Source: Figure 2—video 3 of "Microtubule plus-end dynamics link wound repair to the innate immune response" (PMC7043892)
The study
The authors use a short pulse (1–3 s) of a 405 nm laser to make small wounds, about 2 µm across, in the epidermis of living young adult C. elegans immobilised with levamisole. The main epidermis, hyp7, is one large syncytium under the cuticle. They film how its membrane, cytoskeleton and signalling proteins behave after injury.

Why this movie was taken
It is part of the basic description of microtubule behaviour around wounds, with no RNAi treatment mentioned. The worm expresses EBP-2::GFP, the worm EB1, in the adult epidermis (col-19 promoter). This protein binds the growing plus ends of microtubules. Single greyscale panel; brighter means more EBP-2::GFP. The authors note that a merge of this movie with an actin movie also exists, so the worm probably carries a red actin marker, not shown here. An asterisk should mark the wound site; each worm received one to three wounds. The printed clock (min:sec) runs from 00:00 to 08:18, about 3.3 s per frame if evenly spaced. Scale bar 5 µm.

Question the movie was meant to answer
Does the distribution or movement of EB1 change in the epidermis after a laser wound, and if so when and where?

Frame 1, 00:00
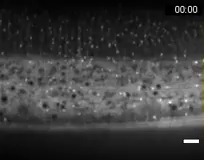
The adult epidermis hyp7 is one continuous cytoplasm beneath the cuticle, so a laser puncture injures a local patch of a giant shared cell. EBP-2::GFP binds the growing plus ends of microtubules and soon lets go as the lattice behind them matures, so each small spot or short comet probably marks a polymerising tip, while unbound protein gives a diffuse cytosolic haze.

Two regions differ sharply. The dim band dotted with discrete puncta is probably the very thin epidermis over body-wall muscle, where little cytoplasm leaves tips easy to see. Some puncta line up in faint tracks across the worm's long axis, fitting the circumferential microtubule arrays known from other work. The thicker lateral epidermis holds much more soluble EBP-2, and its round dark holes are probably vesicles or other organelles that exclude it. Its brightest spots could be plus ends or small clusters; a single frame cannot separate them or show growth direction.

The experiment asks whether a tiny wound changes where microtubules grow. At this time plus ends are scattered through both regions, with no evident ring or focus of EBP-2 and no recognisable wound or asterisk. The array looks like a baseline state, though this frame alone cannot establish whether the laser has already fired.

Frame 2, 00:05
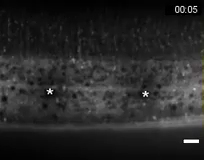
Two laser wounds have now been made in the lateral epidermis, and the whole syncytium has lost EBP-2::GFP signal, most deeply around both. The asterisks make the previous frame the probable pre-wound baseline. Within about 5 µm of each wound the signal falls to roughly 40–50% of that baseline, too wide to be a 2 µm puncture alone, while cytoplasm more than 10 µm away keeps about 70%. The 405 nm pulse probably bleached GFP near the wounds, with soluble EBP-2 exchanging through the shared cytoplasm; some leakage is also possible. The wider loss may be spreading bleached protein, bleaching by the imaging itself or a change in acquisition, and this movie cannot tell these apart.

Most bright puncta near the wounds have gone, and those over the muscle, far from either wound, stand out less from the haze too, although streaks across the worm's long axis persist. The dark organelles keep their places, and the actin marker of the same worm, filmed alongside, keeps nearly all its brightness away from the wounds, so a large focus shift is unlikely. Plus ends may have paused or shed EBP-2, perhaps through a wound-triggered calcium rise, but bleaching or a small focus change could also dim them. EBP-2 has not visibly gathered at either wound, though the asterisks cover the sites.

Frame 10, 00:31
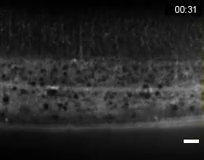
The syncytium has largely refilled the broad dim zones with EBP-2::GFP, leaving a compact dark patch of a few micrometres at each wound. Close to the wounds the signal climbs to about the level of distant cytoplasm, which itself stays about a third below baseline. This quick local recovery supports bleaching followed by exchange through the shared cytoplasm. The remaining patches are probably the damaged sites themselves, or organelles and debris that exclude the protein.

A bright bar borders the muscle-facing side of the patch at one wound, and smaller bright spots border the other. They are already present at about 00:21, as the asterisks go, and have brightened by 00:31. EBP-2 is probably beginning to gather there, on one side rather than as a ring, although laser-induced autofluorescence is possible. The onset under the asterisks is uncertain.

Bright puncta that survived at 00:05 in the lateral epidermis, even far from the wounds, mostly faded by 00:15, while the surrounding haze persisted. Over the muscle, the faint spots that remain hardly move between successive times. Local bleaching explains neither well, so plus ends have probably paused widely, though a slight focus change remains possible.

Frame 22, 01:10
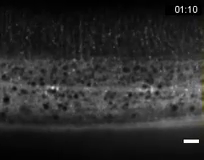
Microtubule growth is probably restarting across the syncytium. Discrete EBP-2::GFP puncta begin to return at about 00:40–00:50 and are numerous by 01:10, over the muscle and in the lateral epidermis, including far from the wounds, though over the muscle they are still fainter than at 00:00. Spots over the muscle also begin to shift along the circumference again, at first slowly, about 0.15 µm/s. Bound EBP-2 normally exchanges within seconds, so this delayed return of both spots and movement fits a temporary stall in polymerisation, perhaps as calcium falls back, better than bleaching. Refocusing is a weaker explanation, because the actin marker filmed alongside stays equally sharp through this interval.

EBP-2 meanwhile builds up at both wounds. The bar at one breaks into a brighter cluster with spots flanking the dark patch, which shrinks as cytoplasm probably refills it or the damage closes. At the other, the bar brightens and a second streak forms beside it along the wound. This continuing growth makes static autofluorescence an incomplete explanation. EBP-2 may mark tips growing locally or arriving there, but directed movement toward the wounds is not resolved, and neither wound has a complete ring.

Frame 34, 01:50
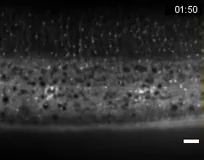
Microtubule growth has recovered across the syncytium and is now also concentrating at the wounds. EBP-2 puncta over the muscle and in the lateral epidermis become progressively more numerous and distinct, and over the muscle their contrast against the haze is back to its starting level by about 01:30. Individual comets there can be followed along circumferential paths, most of them running from the muscle band toward the lateral epidermis at about 0.2 µm/s. That is close to the 0.22 µm/s reported for EBP-2 in this part of the adult epidermis [PMC5053806]. Renewed movement strengthens the stall-and-restart reading more than brighter spots alone could.

At one wound, EBP-2 extends from the original cluster down both sides of the dark patch and by 01:50 nearly encloses it, forming a patchy ring about 4 µm across. Microtubules probably grow into, or are nucleated in, the cytoplasm bordering the damage, perhaps helping to organise repair. The actin marker filmed alongside shows no build-up at either wound yet, so EBP-2 gathers first. The other wound gains a broader, irregular cluster with new spots beside it, but no clear ring, so the two sites differ in geometry or timing.

Away from the wounds, a small EBP-2 focus brightens by 01:24, and scattered puncta then appear around it, possibly a local burst of nucleation.

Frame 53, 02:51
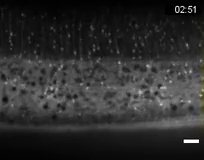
Microtubule growth stays active across the syncytium, while the concentration of EBP-2 at both wounds loosens. At the first wound, the patchy ring dims and breaks into separate spots around several small dark areas, without clearly closing inward. At the second, the broad cluster shrinks to one bright focus by about 02:10, which persists through 02:44 and is weaker by 02:51. The surrounding haze and distant puncta remain strong, so general bleaching or defocus is a poor explanation. Probably fewer tips are growing at the wounds as the first burst subsides or spreads, although EBP-2 reports only growing ends and stable microtubules could remain there unseen.

Over the muscle, puncta keep changing position, many along the circumferential tracks, so the recovered array is still dynamic. In the lateral epidermis beyond the second wound, puncta replace one another over a widening area with no lasting focus, which weakens the idea of a fixed nucleation site there. Some puncta line up obliquely between the first wound and the muscle border, but their direction is unresolved.

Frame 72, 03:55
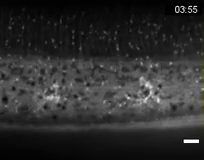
EBP-2 is gathering at both wounds again, and at the second more strongly than in the first burst, so the loosening was a lull.

At the second wound, separate spots among the dark organelles are joined by strands at about 03:25. By 03:55 these form a bright branched band roughly 9–10 µm long, curving around one side of a dark area without closing a ring. The first wound re-forms a patchy cluster, mostly after 03:25, with its brightest part on the side away from the muscle and the innermost 1 µm still dimmer than at 01:50. The band stays in place while brightening, unlike a single travelling comet, so it probably represents many short-lived tips crowded into the cytoplasm between organelles, or EBP-2 held along bundled microtubules or other wound material. The actin marker filmed alongside starts to build up at both wounds at about 03:00, just before this second rise, so the returning EBP-2 may be organised by, or trapped in, the new actin.

Beyond the second wound, lateral puncta become sparser and dimmer, while those over the muscle still travel, mostly toward the lateral epidermis. Growth or EBP-2 may be shifting locally toward the wound, though a small focus change could contribute and no directed flow at the wound is resolved.

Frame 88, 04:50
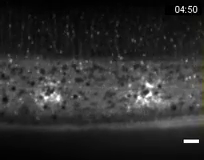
The syncytium keeps concentrating EBP-2 at both wounds, now as dense, lasting masses within wider halos of spots. At the second wound, the branched band thickens and separates, mostly by 04:21, into a bright crescent on the muscle side of a dark area about 2 µm across and a limb on the other. Both hold their places to 04:50 while new spots broaden the cluster beyond the limb. The first wound gains a bright, patchy arc along one side of its dark patch, away from the muscle, with weaker spots opposite. Neither wound has a closed ring.

A single growing tip would move on within seconds, so these fixed masses probably reflect constant turnover of many tips, or EBP-2 held on bundled microtubules or wound material. The surrounding halos change between times, which suits continuing local growth better.

Over the muscle, puncta stay about as bright against the haze as before and keep travelling at about 0.25 µm/s, mostly toward the lateral epidermis. The wounds are therefore not evidently drawing EBP-2 or growth away from the distant array. Comets run this way all along the band, not only opposite the wounds, so the direction probably reflects the array's own polarity, and no inward flow at the wounds is resolved.

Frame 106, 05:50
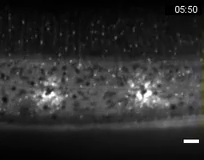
The syncytium is packing EBP-2 more tightly against the damage at both wounds, while the looser halos reach about 11–15 µm across. At the second wound, the brightest signal passes to the side away from the muscle: the limb there thickens, a second mass grows beside it, and by 05:50 the two flank the small dark area closely as a V. The muscle-side crescent stops growing. The dark area looks narrower, while neighbouring organelles stay in place. A further focus appears on the muscle side by 05:20 and is still there at 05:50. At the first wound, the arc draws against the dark patch and becomes continuous, with more spots opposite, but neither ring is closed.

Dense tip growth, or EBP-2 retained on microtubules crowded at the wound edge, would explain this. Tightening could accompany closure, although the dark area need not be the membrane opening itself. In the film of the actin marker in this worm, the actin cloud is broader and brightest about 3–6 µm out, so the dense EBP-2 lies on its inner side.

Beyond the second wound, short rows of puncta appear and rearrange within about ten seconds, as expected of growing tips, without resolved inward travel. Puncta over the muscle remain plentiful and mobile.

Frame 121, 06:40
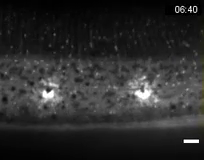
The syncytium is consolidating EBP-2 into one compact mass at each wound, on the side facing away from the visible muscle band. At the second wound, the two flanking masses thicken and join beneath the dark area, mostly between 06:11 and 06:34, leaving a continuous cup by 06:40. The dark area narrows to a small notch, although display saturation may exaggerate the merger. The first wound's arc likewise condenses into a dense block, while its outer halo on that side fades. The block's edge has crept toward the muscle across the dark patch by about 1.3 µm since 04:50, roughly 0.7 µm/min, far slower than a growing tip, so it reflects filling or closing of the patch rather than comet travel.

EBP-2 on the opposite sides stays looser. The focus on the muscle side of the second wound disperses after 06:11, while short streaks form or persist on the muscle side of both wounds, possibly bundled microtubules or aligned tips. Growth is probably becoming restricted to the damage border, or EBP-2 is being retained there, perhaps as repair draws in the cytoplasm, but closure itself is not shown. Puncta over the muscle still travel along the circumference, so the distant array keeps growing.

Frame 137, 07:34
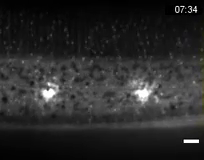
The syncytium keeps drawing EBP-2 in around both injuries, and the last dark gaps beside the bright masses are filling. At the wound with the sharper V-shaped notch, the mass fattens steadily, its edge advancing about another 1 µm toward the muscle, until only a small dark spot remains. A bridge on one side becomes clear by about 07:24, linking the mass to the streak on the muscle side, so EBP-2 now almost encircles that spot. At the other wound, with the wider halo, the narrow notch is lost by about 07:05, and a short curved strand about 2.5 µm long stands apart from the mass on the side away from the muscle, clear from about 06:51 and still present. Damaged cytoplasm is probably being repopulated as repair proceeds, but saturation hides internal detail and membrane closure is not shown.

The streak and the curved strand hold their places for most of a minute, too long for one growing tip, favouring EBP-2 along a microtubule bundle or repeated growth on one track. The halo away from the streak fades, consistent with consolidation. Puncta over the muscle keep moving, mostly toward the lateral epidermis, so microtubule growth continues elsewhere, but they are growing fainter as the haze dims, probably by bleaching. Inward flow at the wounds is not resolved.

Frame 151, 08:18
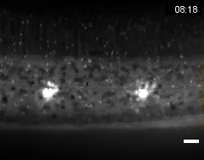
The syncytium is holding dense EBP-2 at both injuries, but the two now diverge. At the wound with the streak on its muscle side, the last small dark spot mostly fills by about 07:50. The bridge then brightens steadily, joining mass and streak into one hook around a narrow slit that stays open at one end, so EBP-2 has not closed into a ring. At the other wound, the mass becomes rounder, smaller and somewhat dimmer, only partly explained by the general fading of the haze, so its accumulation is probably past its peak. The diffuse muscle-side halo there resolves into two or three spokes about 3 µm long, while the curved strand on the opposite side fades almost to the haze.

Hook and spokes outlast any single comet, so they are probably microtubule bundles carrying repeated growth, or EBP-2 retained along them; whether tips grow inward or outward is unresolved. Puncta over the muscle, though fainter than at 04:50, still travel at about 0.24 µm/s, mostly toward the lateral epidermis. Thus, eight minutes after injury, EBP-2 remains locally concentrated without the distant array stopping, but this marker cannot show whether the membrane has sealed.

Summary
The epidermal syncytium shares one cytoplasm, in which EBP-2 marks growing microtubule plus ends and unbound protein forms a haze. At 00:00, puncta are scattered over muscle and through the lateral epidermis. By 00:05, two wounds have deeply dimmed the signal around them, and distant haze has fallen by about a third. The dim zones largely refill by 00:31, probably by exchange after bleaching. Puncta fade even far away and barely move until about 00:45; they then return, regaining their starting contrast over muscle by about 01:30 and full speed, about 0.25 µm/s, by about 02:00. This suggests a temporary growth stall.

EBP-2 gathers beside the damage by about 00:21 and nearly encloses one wound at 01:50. It loosens by 02:51, then rises again by 03:55. By 05:50, dense masses with halos roughly 11–15 µm across surround both wounds, brightest on the side away from the visible muscle band. From about 06:40 the masses compact, the dark gaps largely fill and the halos thin, leaving a hook at one wound and short spokes at the other, whose mass has begun to shrink by 08:18. Comets over muscle keep travelling, mostly toward the lateral epidermis. Repair probably concentrates growth locally, but membrane closure is not shown.

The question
Yes: EBP-2 redistributes to both wounds. Local gathering is visible by about 00:21 and clear at 01:10, against the scattered pattern at 00:00. It becomes strong at 03:55, broad at 05:50 and compact at 08:18, within a few micrometres of the damage. The movie therefore answers where and when distribution changes clearly, except for the first 20 seconds, when asterisks hide the sites. On movement, it shows a stall and recovery, then steady comets over muscle running mainly toward the lateral epidermis. They do so all along the band, so this is probably array polarity rather than attraction to the wounds; an unwounded adult study found growth in both directions there [PMC5053806]. One time point before injury cannot show whether wounding changed it. Around the wounds, travel toward the damage is not resolved. Dense signal could mean more growing tips, EBP-2 retained there, or both. One worm, without an unwounded control, cannot establish how general this is; in another worm of the same study, no early cluster is obvious in the first four minutes.

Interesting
1. Puncta fade and stop moving far from the wounds, then recover over about a minute and a half. Epidermal wounding is known to raise calcium at once [PMC7855202], so a calcium-linked pause could spread through the syncytium. Confidence in the stall is moderate: the actin marker filmed alongside stays sharp while puncta return, but it lost a little fine detail at wounding, and baseline movement is unknown. Levamisole can itself inhibit EBP-2 dynamics [PMC5053806]. Image calcium with EBP-2 in three dimensions, with a longer baseline and non-wounding laser controls.

2. Both wounds show early gathering, a lull around 02:51, then a larger accumulation. In the actin film of these wounds, actin is absent during the first gathering and begins to build at about 03:00, just before the second. Two mechanisms, an early one without actin and a later one with it, could explain this. Confidence in the sequence is moderate to high here; its cause is unknown. Block actin assembly and ask whether only the second phase is lost, in many worms with single or staggered wounds.

3. Late masses, hook and spokes outlast single comets, and the masses lie mainly on the side away from the visible muscle band, inside a broader actin cloud. Local nucleation, bundled tracks or EBP-2 retention could explain this. Confidence in persistence is high, in mechanism low; two wounds cannot establish a side preference. Combine tubulin and γ-tubulin imaging, EBP-2 photobleaching recovery, faster tracking and acute microtubule depolymerisation; map side bias across many wounds.

